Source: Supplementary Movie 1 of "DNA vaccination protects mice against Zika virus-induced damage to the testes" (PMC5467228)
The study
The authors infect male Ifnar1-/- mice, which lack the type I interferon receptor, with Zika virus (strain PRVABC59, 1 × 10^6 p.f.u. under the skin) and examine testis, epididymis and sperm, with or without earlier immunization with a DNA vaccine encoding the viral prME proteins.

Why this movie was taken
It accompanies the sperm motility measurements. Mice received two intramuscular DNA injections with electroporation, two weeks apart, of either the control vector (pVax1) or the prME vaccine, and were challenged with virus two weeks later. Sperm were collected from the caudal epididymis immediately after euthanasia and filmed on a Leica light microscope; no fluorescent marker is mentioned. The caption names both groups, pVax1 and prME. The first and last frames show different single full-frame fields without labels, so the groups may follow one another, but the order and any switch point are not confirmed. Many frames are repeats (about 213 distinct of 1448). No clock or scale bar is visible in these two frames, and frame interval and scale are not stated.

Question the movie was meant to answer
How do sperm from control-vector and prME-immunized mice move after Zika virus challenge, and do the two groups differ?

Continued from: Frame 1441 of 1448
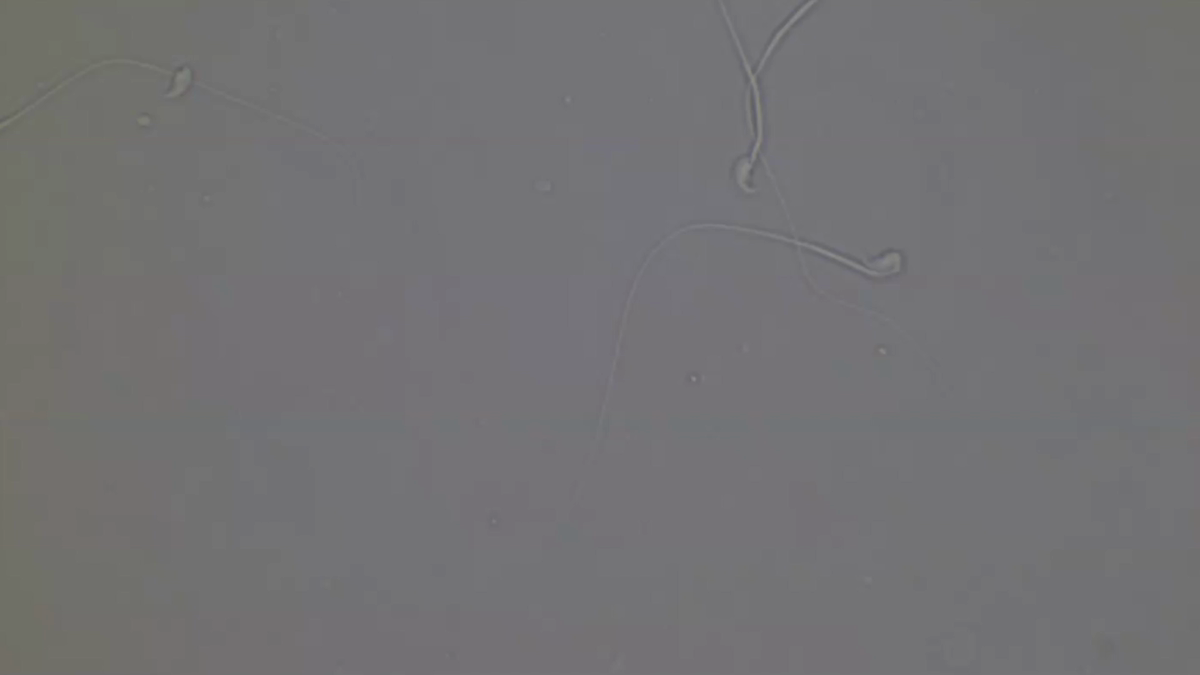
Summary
Mouse sperm swim when dynein motors, using ATP, slide axonemal microtubules and send bends along the flagellum. In the prME field (caption by frame 46; same field from frame 1 to about 652), progressive swimmers entered about a dozen times and crossed it, far faster than particles drifted. One sperm instead stayed and circled clockwise for the whole clip, about six loops of roughly 90 to 120 frames each. Midpiece bends reversed within three to six frames (121–130), and an S-shaped flagellum at 130 fits staggered dynein activity along the tail. Two sperm kept nearly fixed arcs throughout, while another pivoted in place, its midpiece beating but its distal tail coiled.

By frame 655 the movie had cut to a sparse field, captioned pVax1 by 679. Its one clear flagellum held its posture until 1051 while particles drifted past, which suggests an attached cell with a stopped axoneme. A sickle-shaped body there is probably a detached sperm head. An unlabelled third field (1054–1447) held four overlapping flagella and another apparently tailless head. None moved, but neither did any particle, so this could even be repeated images and its stillness is weaker evidence.

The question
The movie answers it partly. Sperm from the prME group include many vigorous swimmers alongside a few immotile or tethered cells (frames 1–652, especially 121–130, 226–250 and 478–481). The one clear pVax1 sperm never visibly beat and no swimmer crossed its field (655–1051). The immobile sperm at 1054–1447 probably belong to pVax1 too, but carry no label. This contrast fits prME immunization preserving motility after challenge, and agrees with low sperm counts and poor motility reported in other Zika-infected mice (PMC9936774). The labelled pVax1 evidence is essentially one cell, fields may have been selected, repeated frames limit timing, and no uninfected control appears. Motile fractions, beat frequencies and the cause of immotility cannot be obtained here.

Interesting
1. One prME sperm circles throughout (1–649), its hook on the inside of the loop wherever it can be read. In other mouse sperm, cells that do not roll convert an uneven beat into circles (PMC4354980). Confidence in the circling is high, in the lack of rolling moderate. High-speed imaging of head brightness and hook side, in matched medium with and without calcium, would test it.

2. The tethered prME sperm bends its midpiece while its distal flagellum stays coiled (184–649), and some swimmers carry a bead behind the midpiece (166–196, 370–442, 571–628), probably a cytoplasmic droplet. Both could reflect incomplete epididymal maturation; osmotic swelling could also coil tails. The structures are clear, their cause is a guess. Counting coils and droplets in iso-osmotic medium, with and without infection, would test it.

3. A head-like body without a visible tail lies in the pVax1 field (655–1051), and a hooked head lies on another sperm's flagellum in the final field (1054–1447). They could reflect a weak head–tail junction or handling damage; two objects cannot show a group effect, and debris or overlap could mimic them. Blinded counts of tailless heads after gentle collection, with staining of neck proteins, would test this across groups.

4. Several immotile sperm in the prME and final fields keep head and long tail joined. This favours functional arrest or death in those cells over gross malformation, with moderate confidence, because ultrastructure is unseen. Viability dyes, ATP assays, bicarbonate or cAMP stimulation and electron microscopy would separate these states.

